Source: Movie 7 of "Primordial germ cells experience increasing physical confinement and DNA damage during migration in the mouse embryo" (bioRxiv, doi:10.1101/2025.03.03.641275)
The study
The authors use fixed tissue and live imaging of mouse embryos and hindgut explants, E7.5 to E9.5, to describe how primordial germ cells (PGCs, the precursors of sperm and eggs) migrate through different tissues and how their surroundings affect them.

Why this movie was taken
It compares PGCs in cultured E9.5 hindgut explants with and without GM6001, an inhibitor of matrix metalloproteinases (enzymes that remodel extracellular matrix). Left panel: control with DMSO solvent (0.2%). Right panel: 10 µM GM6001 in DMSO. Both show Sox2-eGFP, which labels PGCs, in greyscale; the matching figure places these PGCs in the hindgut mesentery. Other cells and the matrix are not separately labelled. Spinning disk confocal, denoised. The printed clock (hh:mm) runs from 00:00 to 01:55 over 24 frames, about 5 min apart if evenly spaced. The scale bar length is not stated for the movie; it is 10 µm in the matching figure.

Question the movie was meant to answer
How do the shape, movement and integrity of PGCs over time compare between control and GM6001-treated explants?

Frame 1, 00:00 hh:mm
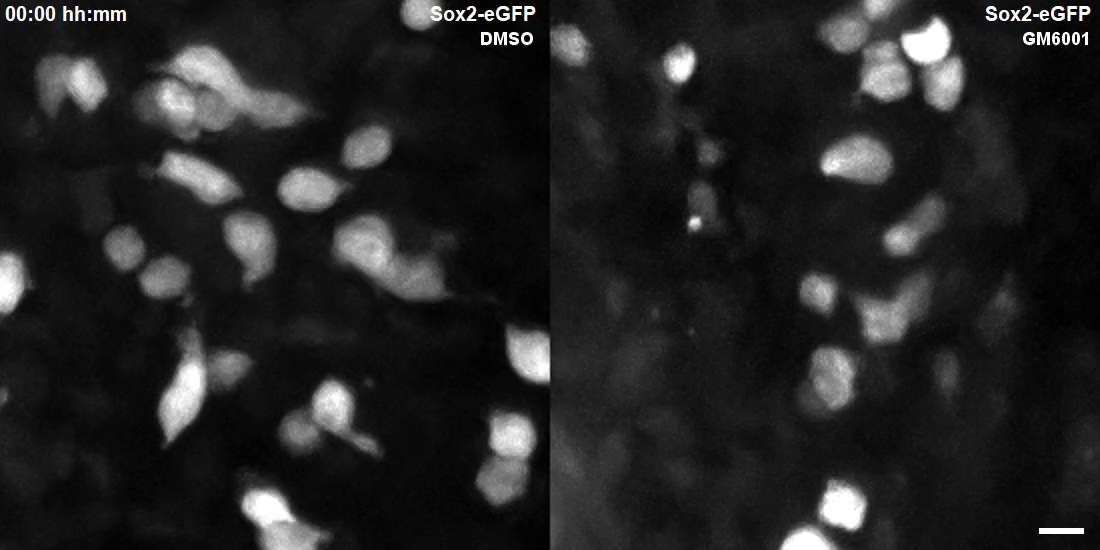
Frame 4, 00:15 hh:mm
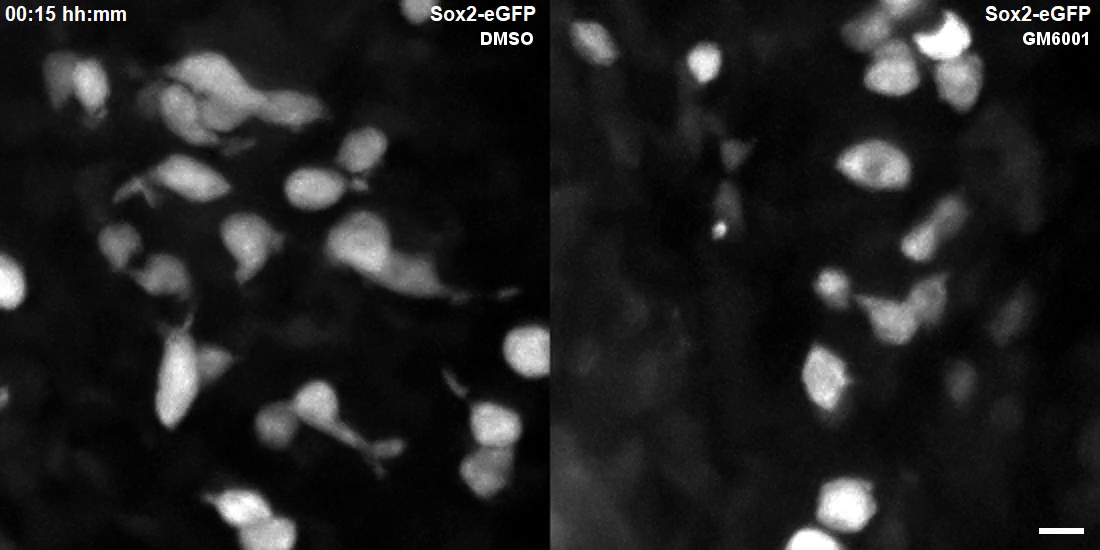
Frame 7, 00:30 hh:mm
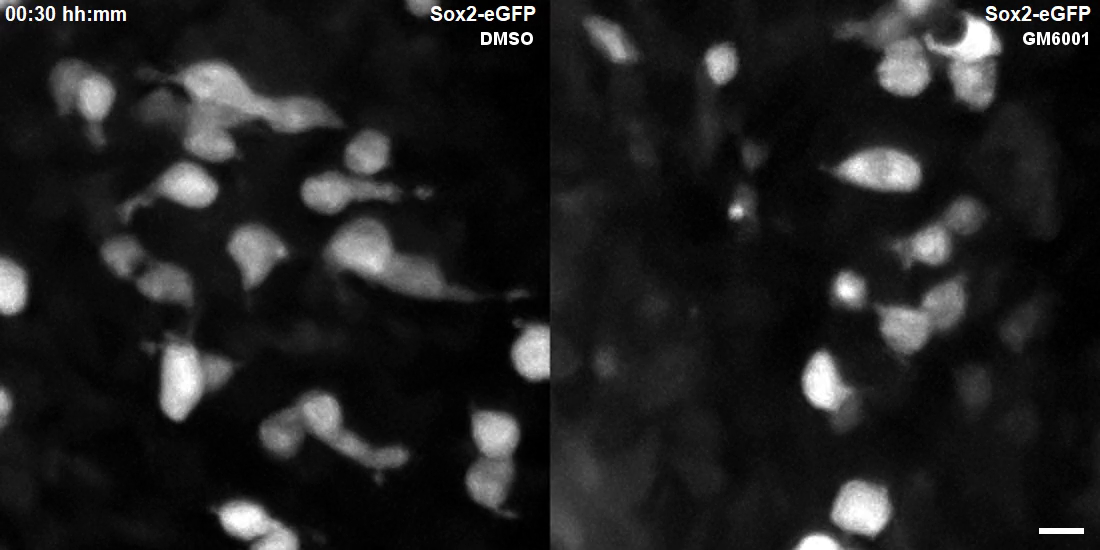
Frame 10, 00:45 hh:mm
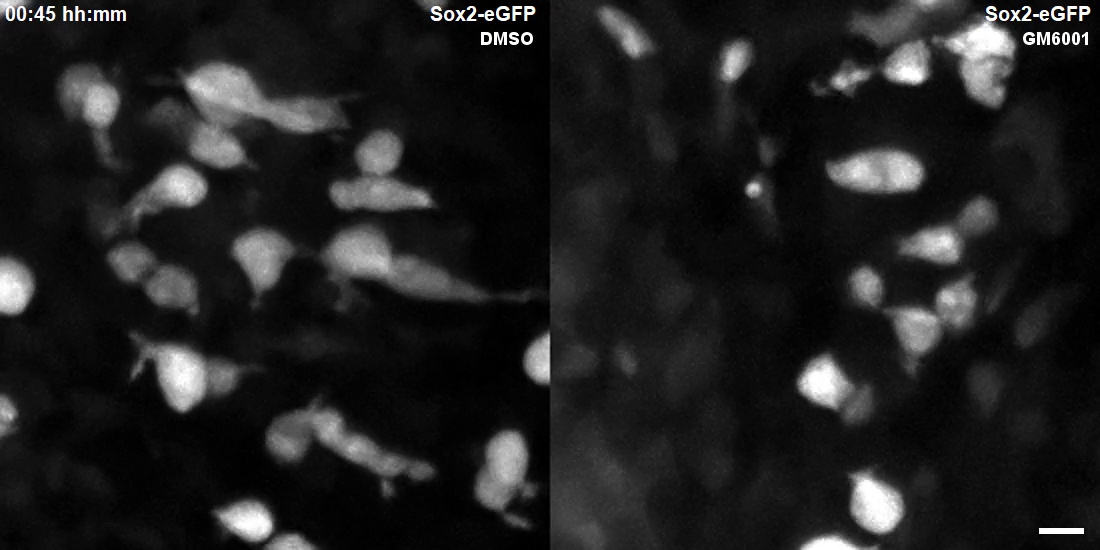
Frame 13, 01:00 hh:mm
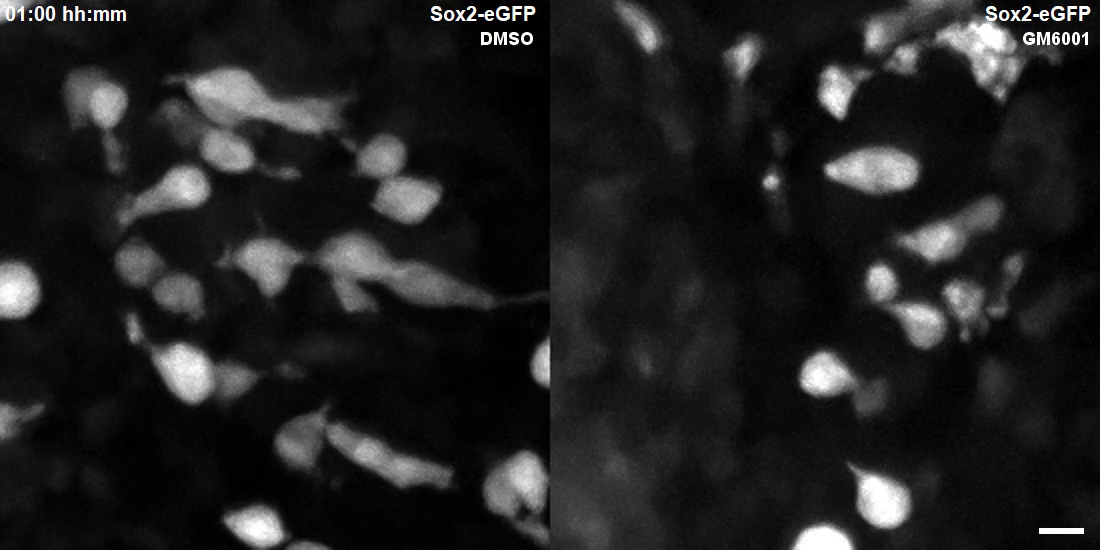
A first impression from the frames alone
A treated PGC appears stretched between a held tip and drifting tissue for about an hour, then snaps forward in one interval. Seen: from frame 1 to 13 the tapered tip stays almost fixed while neighbouring PGCs drift the opposite way. The rear edge shifts with the drift over the first 40 min, lengthening the cell by roughly a third. A bulb then appears at the tip (frame 14), and within about 5 min nearly the whole body lies ahead of its old tip position with a thin tail (frame 15). It comes to rest over the site of the dim cells its tip had pointed to. Inference: the elongation may be partly passive, with an anchored front and a rear dragged by tissue that cannot be remodelled under MMP inhibition. Rear release or breakthrough of a narrow gap would then discharge stored tension or pressure into the bulb. The notes describe the jump but not this load-and-release sequence. An actively growing cell followed by ordinary bleb-driven movement is the main alternative.

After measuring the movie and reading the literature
Germ cell extends forward, then jumps; not stretched
In one drug-treated explant a single mouse germ cell lengthens and then jumps about 17 micrometres in five minutes, but tracking shows that its tip crept forward through moving tissue and was not held while the tissue dragged its rear, and the paper already shows the jump.

What could not be tested comes first. Only GFP in germ cells is labelled, at 5 min intervals, in one GM6001 explant, so force, matrix and nucleus are out of reach. Everything below concerns 1 cell and 1 jump.

Primordial germ cells in the E9.5 mesentery push out a protrusion, lengthen, then bring the body up. The first reader proposed something more mechanical for this cell: tip held, rear dragged by tissue, tension stored for an hour, then a snap.

The lengthening and the jump are real. The cell grows from about 16 to 22 µm between frames 5 and 9, loses some length by frame 12, shows a necked bulb at frame 14, and lies about 17 µm further on at frame 15 with a thin tail. Nearby tissue moves about 1 px or less. No comparable step survived checking in DMSO cells or in Movies 1, 5 and 6; the 13 large apparent steps viewed were linking errors.

The loading story fails. The tip drifts right with everything else for 20 min, then advances left, so it merely returns to its starting pixel. Against neighbouring tissue it has advanced 8-12 µm by frame 12, depending on which side is the reference; the rear first keeps pace, then also advances. There is no net lengthening during the fastest drift. Tissue on the left moves right faster than tissue on the right in 13 of 13 intervals, compressing the field along the cell's axis by about 7%. Uniform drag should have shortened the cell. The zone touching the cell could not be tracked, so a purely local hold is unlikely but not strictly excluded.

The best reading is forward extension and rapid passage through a tight spot, an abrupt form of the cycle in Fig. 1l. That it is active, and that a gap exists, is inferred. Against it, summed signal rises about 30% during lengthening, so movement in depth may contribute, and the cell is saturated and lobed afterwards, so damage may already be under way.

One coincidence: near-left drift falls from about 5 to 1 px per frame in the interval of the jump, at all distances measured. One event cannot separate this from settling.

The paper already displays this jump: Fig. 4f is this cell from frame 14 onward, and the text describes rapid deformation and fragmentation, as does the published version. Load-and-release under GM6001 is known from HT1080 cells, where nuclear recoil after pore passage drives a speed peak. What was new in the finding, passive stretching by drifting tissue, is not supported.

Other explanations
1. Passive stretch between an anchored tip and dragged tissue, then elastic snap (the reader's reading). For: lengthening precedes the jump; the rear moves with tissue for the first 30 min. Against: tip not fixed, no net lengthening in the fastest drift, shortening at f9-12, compressive strain. About 5%.

2. Load and release inside the cell: nucleus or cell body deforms at a pore and recoils after passage, without tissue drag. For: neck, jump, rounding; shown in cultured cells. Against: nothing specific, but no nuclear label. This is a possible mechanism within the best explanation, untested and not excluded.

3. Early death or rupture: detachment, rounding and blebbing throw the body forward. For: saturation and multiple lobes at f16-24; the authors read the sequel as rupture. Against: the move follows the earlier axis into a bulb. About 16%.

4. A second cell entering focus while the first leaves. For: brightness change, 5 min sampling. Against: bulb and tail continuity; none seen at the site before, none left behind. About 4%.

5. Explant-wide change. For: near-left drift falls from 5.3 to 1.2 px/frame in the same interval, at all distances measured. Against: no local signature, one coincidence in one explant. About 5% that it is causal.

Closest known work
Nearest opened: PMC6627020, Krause et al. 2019: HT1080 cells in collagen with and without GM6001. Slow deformation at a pore, then rear release and rapid recoil and rounding, with up to sixfold speed peaks (0.87 vs 0.15 µm/min), higher in microdevices. Same: saltatory load-and-release, including under MMP inhibition. Different: culture, labelled nucleus, many cells, load from the pore and not from tissue drift.
- PMC12998503 (opened): published version of this preprint, same experiment and text on rapid deformation then fragmentation. No tension loading or tissue drift in the passages read.
- Search abstracts only: PMC6863396 (membrane tension and rear retraction in 3D matrix); PMC10110502 (zebrafish PGC protrusion type by tissue); PMC6391022 (bleb inflation in zebrafish PGCs).

Left as new: only a measured pre-jump history of one cell that the paper already shows jumping, and it argues against the proposed mechanism.

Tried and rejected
- Stretch by tissue drift: counted against by landmark flow.
- Duplicate or spliced frames at the jump: frame difference 8.06 at f14→15 lies within the range 5.35-9.11 of the movie.
- Jumps elsewhere: automatic linking gave apparent 10-25 µm steps in DMSO and Movies 1, 5 and 6. I looked at 13 of them: all were linking errors (merges, edges, focus loss, dim fragments). Not every flagged step was viewed. The same linker recovered the real jump (17.1 µm at f14). Movie 6's scale bar was misread as 125 px in a check, so its µm values are not used.
- Local tissue recoil at the jump: drift slows at every distance, no local signature.
- Dark band across the cell at f3-12, possibly mitosis: lasts about 45 min without clean division into equal daughters; no chromatin label; left open.
- The first-pass landmark tracks of the dim cells are unreliable after f14, where correlation falls (minimum 0.45-0.48); only f1-14 is used.

